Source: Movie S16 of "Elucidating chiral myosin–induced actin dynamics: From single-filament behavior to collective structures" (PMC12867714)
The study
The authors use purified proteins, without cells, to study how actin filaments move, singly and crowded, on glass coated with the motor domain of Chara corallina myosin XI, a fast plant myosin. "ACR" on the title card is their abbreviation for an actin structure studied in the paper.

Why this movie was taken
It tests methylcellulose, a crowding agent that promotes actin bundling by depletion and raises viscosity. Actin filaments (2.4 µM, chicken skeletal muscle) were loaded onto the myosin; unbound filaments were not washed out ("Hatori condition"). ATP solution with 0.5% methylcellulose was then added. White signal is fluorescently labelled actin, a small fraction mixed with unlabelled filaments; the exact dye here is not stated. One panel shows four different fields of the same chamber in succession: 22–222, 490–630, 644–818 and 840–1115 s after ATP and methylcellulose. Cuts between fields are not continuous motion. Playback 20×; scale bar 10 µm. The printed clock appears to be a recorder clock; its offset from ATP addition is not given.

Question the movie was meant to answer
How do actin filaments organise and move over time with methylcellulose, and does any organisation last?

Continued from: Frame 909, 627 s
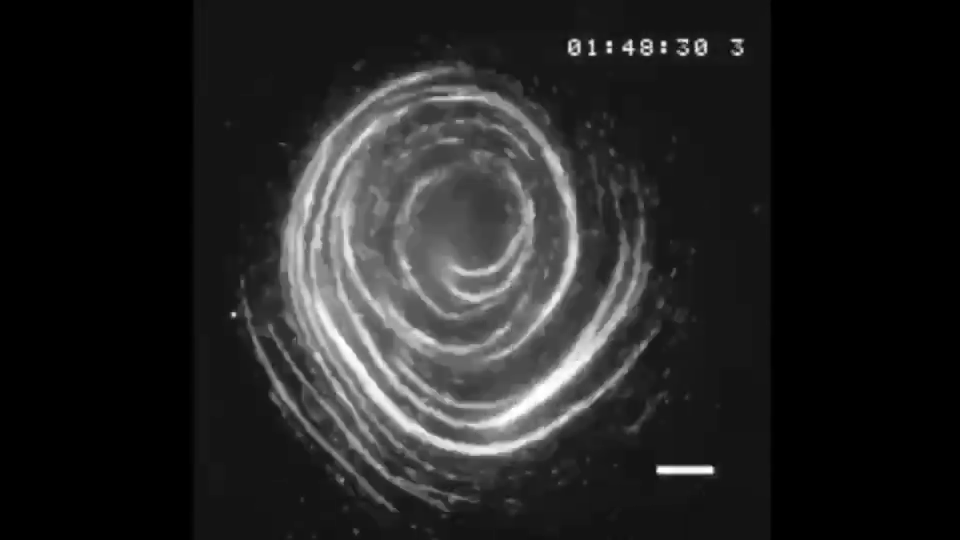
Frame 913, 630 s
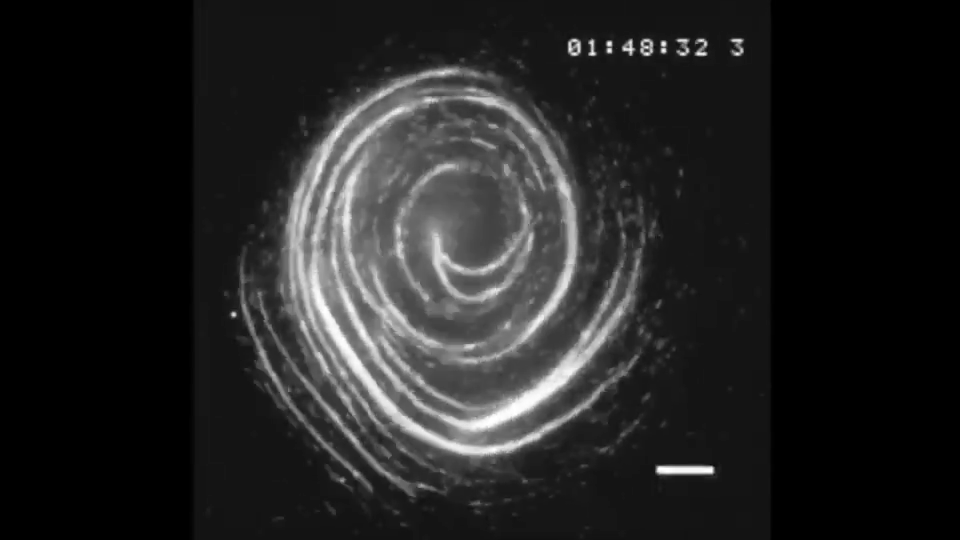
The vortex is still winding its actin clockwise, and its innermost bundles now follow a tighter turn than the ring around them. Over about 2 s on the recorder clock, two neighbouring leading tips in the core advance roughly 6 µm, converge and continue as one. Collision alignment probably steers them together, and depletion could then hold them side by side. They pass inside a retreating tail on an arc of about 8 µm radius, tighter than the 14 µm seen earlier, which further weakens the idea that bundle stiffness alone opens a vortex.

The thin cables at lower left turn up around the left flank, their tips and tails both moving at about 2.5–3 µm/s. My reading that they might be escaping now looks less likely, although they have not yet rejoined the ring. Tails on the right flank also keep drawing in at a similar pace, so inner and outer bundles share polarity and motors remain active throughout. Rigid rotation would make outer cables faster; similar speeds instead fit local propulsion by surface myosin.

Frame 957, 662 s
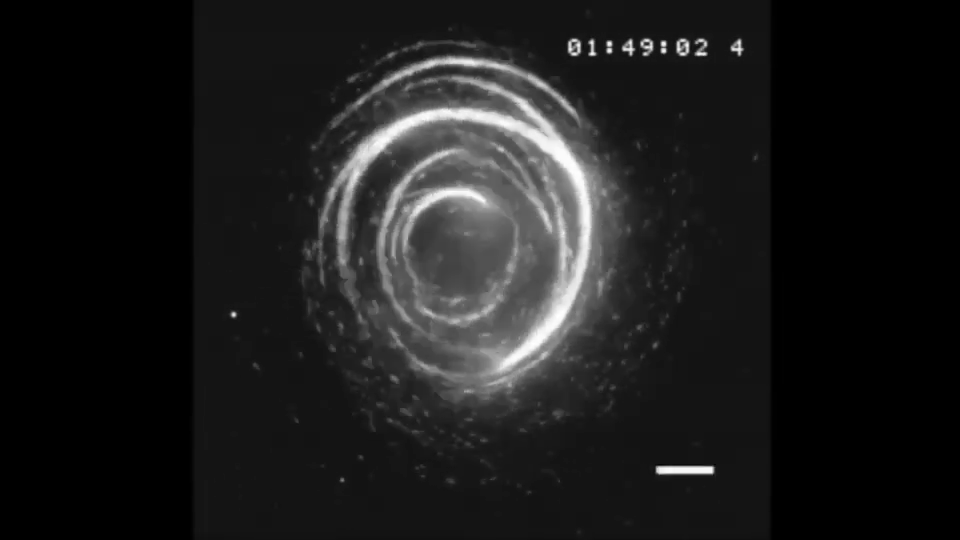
The vortex is compacting because returning actin takes a path inside the one it left. The lower-left cables I once suspected of escaping sweep up the left flank and over the top, converging with the main stream at upper right. A thick bundle follows the right flank down at roughly 2–3 µm/s, and its tip now turns about 10 µm inside the former lower corner. As tails leave that corner, the cabled array narrows from about 70 to 46 µm. Collisions with circulating actin probably steer tips inward.

The merged core bundle makes about 1.3 clockwise turns in 30 s. It first swings outward from its tight turn, leaving a nearly bare core, then settles on an arc of about 10 µm radius. Stiffness may therefore set a lower limit on curvature without opening the vortex.

Short filaments remain along the vacated outer track. Some were probably shed from fraying tails, so capture dominates among cables but retention is incomplete.

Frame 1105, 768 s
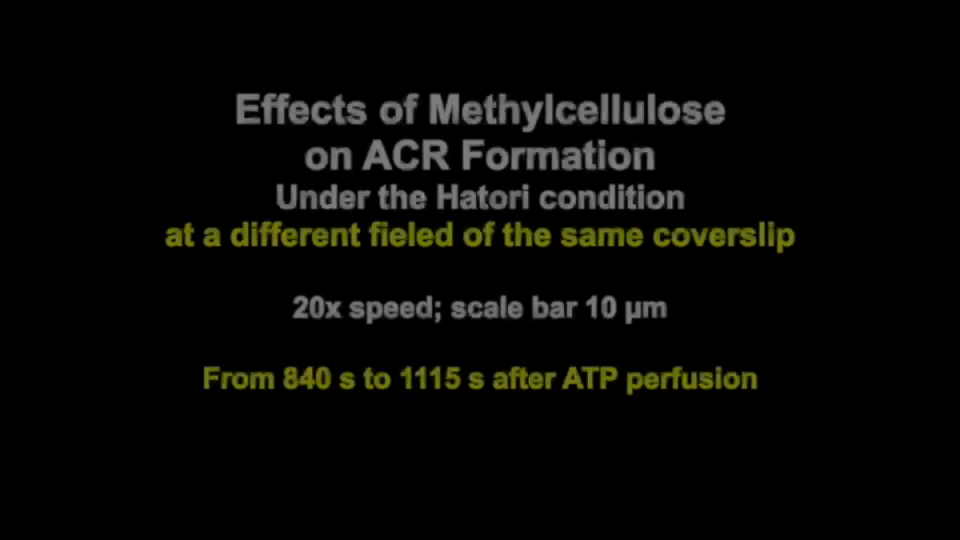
The compact vortex has collapsed after a cable left its lane. Just under 20 s in on the recorder clock, a cable tip on the right flank turns off the ring and heads inward across the circuit at roughly 1.5 µm/s. Within about 6–10 s the core bundle stops turning, straightens, and runs outward through the same flank, kinking where strands cross. The main tip meanwhile climbs the left flank at about 2 µm/s, then runs out over the top. This order points to a crossing cable as the trigger, with core disruption following; what turned that tip is unseen.

Two escaping cables next meet near a hazy knot of buckled filaments, and about 70 s into the interval the left and centre are almost bare. Cables still move near their earlier speed, so ATP loss is an unlikely cause. Short filaments vanish too, perhaps swept along.

Escaped bundles then curl by themselves. One makes at least one full clockwise turn about 12 µm across in some 16 s, near 2.4 µm/s, then begins to straighten; another sweeps clockwise on its own arc. With few neighbours left to steer them, this suggests that clockwise curving comes from the motors. No stable ring forms. The vortex lasted roughly two minutes in view, and the next field is elsewhere.

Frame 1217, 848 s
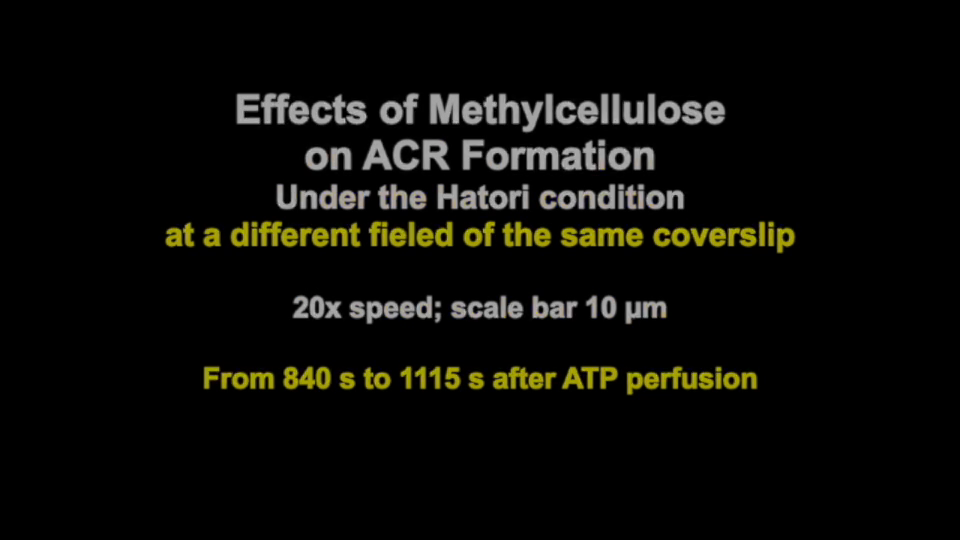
The actin did not visibly change, because only the card for the fourth field is showing, and it gives no evidence about motors or bundles.

By the cards' times, 22 s separate the fields, enough for a cable to glide about 45–65 µm at 2–3 µm/s. Differences at the opening could therefore reflect place as much as age.

This last field spans 275 s, longer than the roughly two minutes the third field's vortex was seen. That figure is only a minimum lifetime, since its assembly went unseen. The long view can test whether vortices simply come and go: a ring forming after another dissolves would mean that bundled actin can still be recruited into circuits. Straight streams throughout would fit progressive bundling that works against closure, while a general slowing would point to failing motors or ATP.

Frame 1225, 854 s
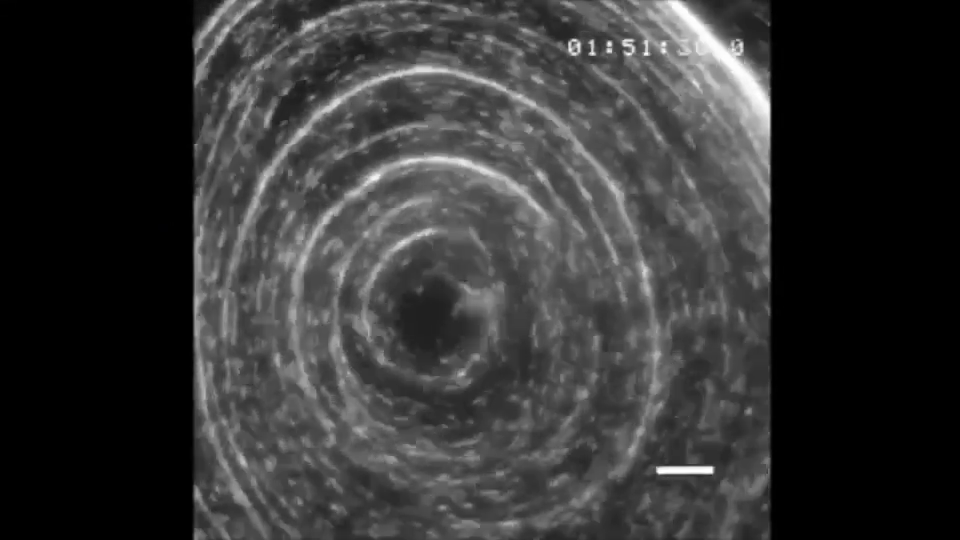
In this fourth field, actin forms the largest vortex yet: nested arcs fill the 100 µm view, and the outermost, about 70 µm from the core, run beyond it. The recorder clock opens about 50 s after the third field's last view. If it runs as it did through fields two and three, this is about 870 s after ATP rather than the card's 840 s. Either way, bundling has not ended vortices across the coverslip; this one was probably already established while the third was collapsing.

It is turning clockwise (as imaged): between two views 2 s apart, short filaments and arcs move along the curves at roughly 2.8 µm/s, with no comparable opposing stream. Long cables alternate with crowded short filaments lying mostly along the same curves, so bundling has not used up the loose actin as I suggested for the second field. These filaments may help steer cable tips by collision. The innermost bundles follow an arc of about 11 µm radius around a bare core, consistent with stiffness limiting how tightly actin can turn. At upper right, a very bright band several micrometres wide separates the array from a dark, actin-poor corner, and may be many cables gathered at its rim.

The balance of entry and exit cannot yet be judged.

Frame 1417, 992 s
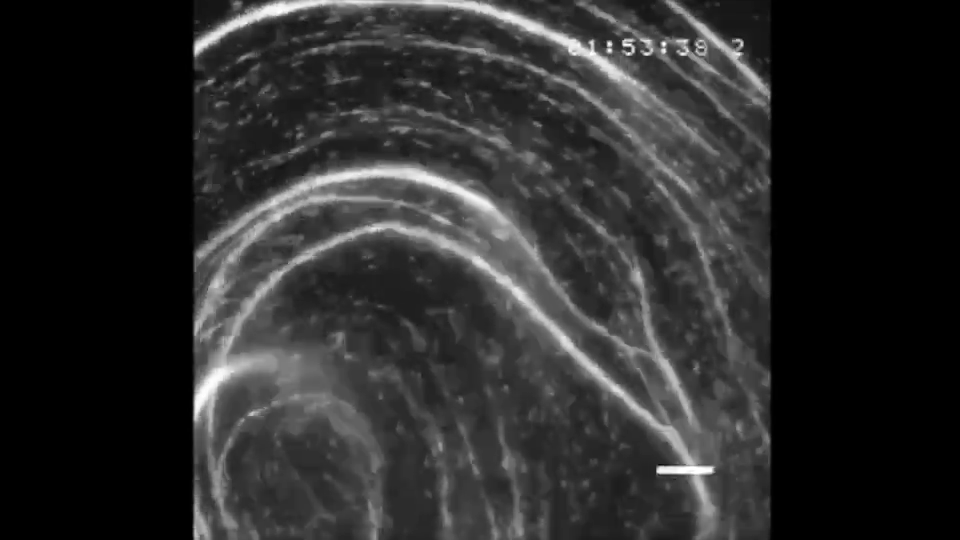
The vortex opens from its core outward, while its centre of rotation shifts rather than disappears. For about 40 s on the recorder clock it stays closed, and a thick cable winds clockwise (as imaged) inward from the right flank. A thin strand then crosses the bare core, and about 10 s later a thick cable's tip turns sharply across it too. The crossing strand folds into a hairpin while a second tip of thick actin runs straight out below; by the end, cables arch over the top and leave along the right side. This order supports core disruption as a trigger for opening, perhaps begun by actin crossing the circuit, though what deflected it is unseen.

One tip would have advanced about 57 µm in the last 22 s, roughly 2.6 µm/s if correctly matched, so motors are probably not failing.

A ring about 29 µm across persists some 35 µm down and left of the original core. Because a speck on the glass stays in place throughout, the stage did not drift: the centre of rotation itself migrated. Cables thicken and join as loose filaments thin out, so my view that bundling spared them held only briefly; export probably contributes.

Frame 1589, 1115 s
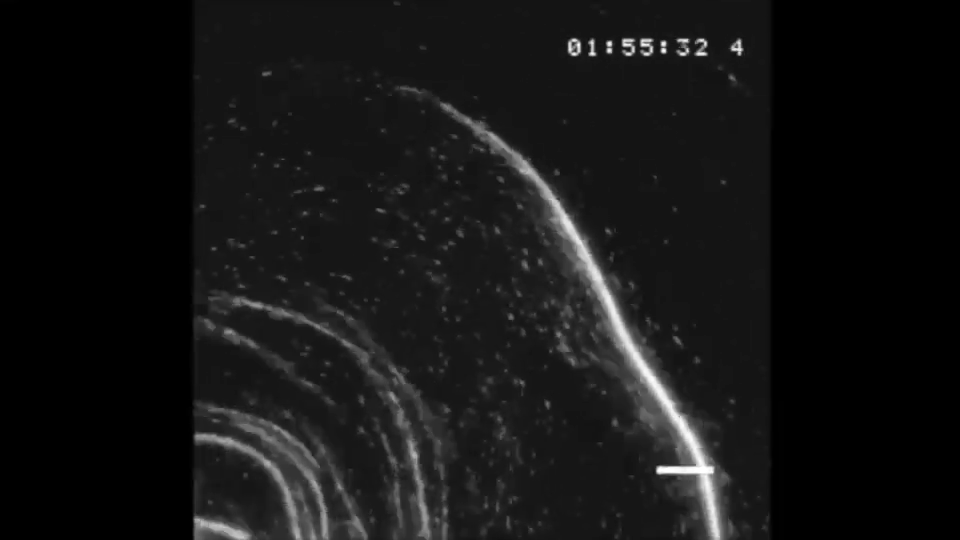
The vortex survives by closing again around its displaced core, while its outer layers glide away, so I was wrong to read the earlier core disruption as its opening. Within 40 s on the recorder clock, cables wrap the new centre and the innermost bundles form a ring about 15 µm across, which then widens and tightens again. Actin around it still moves clockwise (as imaged) at about 2.5–2.8 µm/s up to the last views, so motors have not run down.

Outside, the brightest cable's tail clears the right flank. A second cable's tip then sweeps over the top at roughly 3 µm/s or a little faster, and its tapered tail later follows more slowly. If it is one bundle, it took some 90 s to pass and is probably 200–280 µm long. Nothing comparable follows it, leaving short, sparse filaments, perhaps fragments or shed ends; bleaching may add to the dimming.

The core keeps moving toward the lower left, until it is largely out of view, while the outer cable shifts outward; a speck fixed to the glass rules out stage drift. This order lasted about four minutes in view, shrinking but not gone at the end. Vortices thus persist for minutes while exchanging actin. All three turned clockwise, the way most isolated filaments curve on this motor in the same study's recording, which makes a chiral bias in the motor the likely source.

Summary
Surface-bound *Chara* myosin XI motors use ATP to push actin filaments along the glass. Collisions probably align the filaments, while methylcellulose depletion probably gathers them into cables. The first field (labels 191–260 s) showed nematic order: filaments shared one axis but glided both ways along it at about 3.5 µm/s, and the pattern broke into patches; its start was unseen. The second (343–490 s; card 490–630 s) held a ring about 70 µm across that turned one way, clockwise as imaged, while filaments coarsened into cables. It emptied as cables left without replacement. The third (579–768 s; card 644–818 s) wound incoming cables clockwise, compacted by 662 s, then collapsed after a cable tip crossed the circuit. The fourth (854–1115 s; its clock fits about 870–1115 s) was the largest vortex. Its core migrated and re-closed while outer layers glided away, and it was still turning at the end. Gliding stayed at about 2–3.5 µm/s throughout, so motor failure is an unlikely cause of the losses. Each vortex's fate seems to depend on the balance between cables returning and cables leaving.

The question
Partly answered. With methylcellulose present, the fields run from two-way nematic streaming to thick cables gliding one way in rings (probably the ACR) and spiral vortices. Order lasts minutes but is dynamic: the second field's ring emptied (343–490 s), and the third's wound up and collapsed (579–768 s). The fourth's survived about four minutes, shrinking and shifted but not gone (854–1115 s). No vortex was seen assembling from start to finish, and four fields in succession mix place with time. In the same study's other movies, in which unbound actin was washed out, rings are only about 15–25 µm across, both without methylcellulose (S7) and at 0.5% (S15, whose legend says some disassembled). That contrast suggests that methylcellulose alone does not make the giant vortices; the unwashed, denser actin may matter too. No methylcellulose-free chamber with the same loading was available, so its own contribution to bundling, size or lifetime is not isolated, and persistence beyond 1115 s is unknown.

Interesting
1. All three vortices turned clockwise, and after the third collapsed an escaped bundle made at least one clockwise turn about 12 µm across with few neighbours left to steer it. In the study's Movie S1, without methylcellulose, 76 of 86 isolated filaments tracked also curved clockwise. Curvature built in by the motor is therefore the likely source of the handedness (fairly confident), with collisions straightening it when filaments pack into nematic streams (a guess). Vary single-filament curvature and see whether ring size follows.

2. Inner and outer actin moved at similar speeds: short filaments at about 2.7–3.2 µm/s across most radii, thick cables at about 2–3 µm/s. This argues against rigid rotation and for local propulsion by surface motors (fairly confident), with mostly matched polarity inside bundles (moderate). Isolated filaments move at about 3.7 µm/s in Movie S1, and 4.7 µm/s is published for this motor domain (PMC8872768). Methylcellulose and bundling therefore slow gliding only modestly. Label filament ends to see how two-way traffic becomes one-way.

3. Actin crossing the circuit preceded core disruption in both the third and fourth fields, yet the fourth's core shifted and re-closed, with inner bundles holding rings about 15 µm across. Survival may depend on enough circulating actin to steer tips back (low to moderate confidence). Cut core or outer cables with a laser and track whether the circuit re-closes.

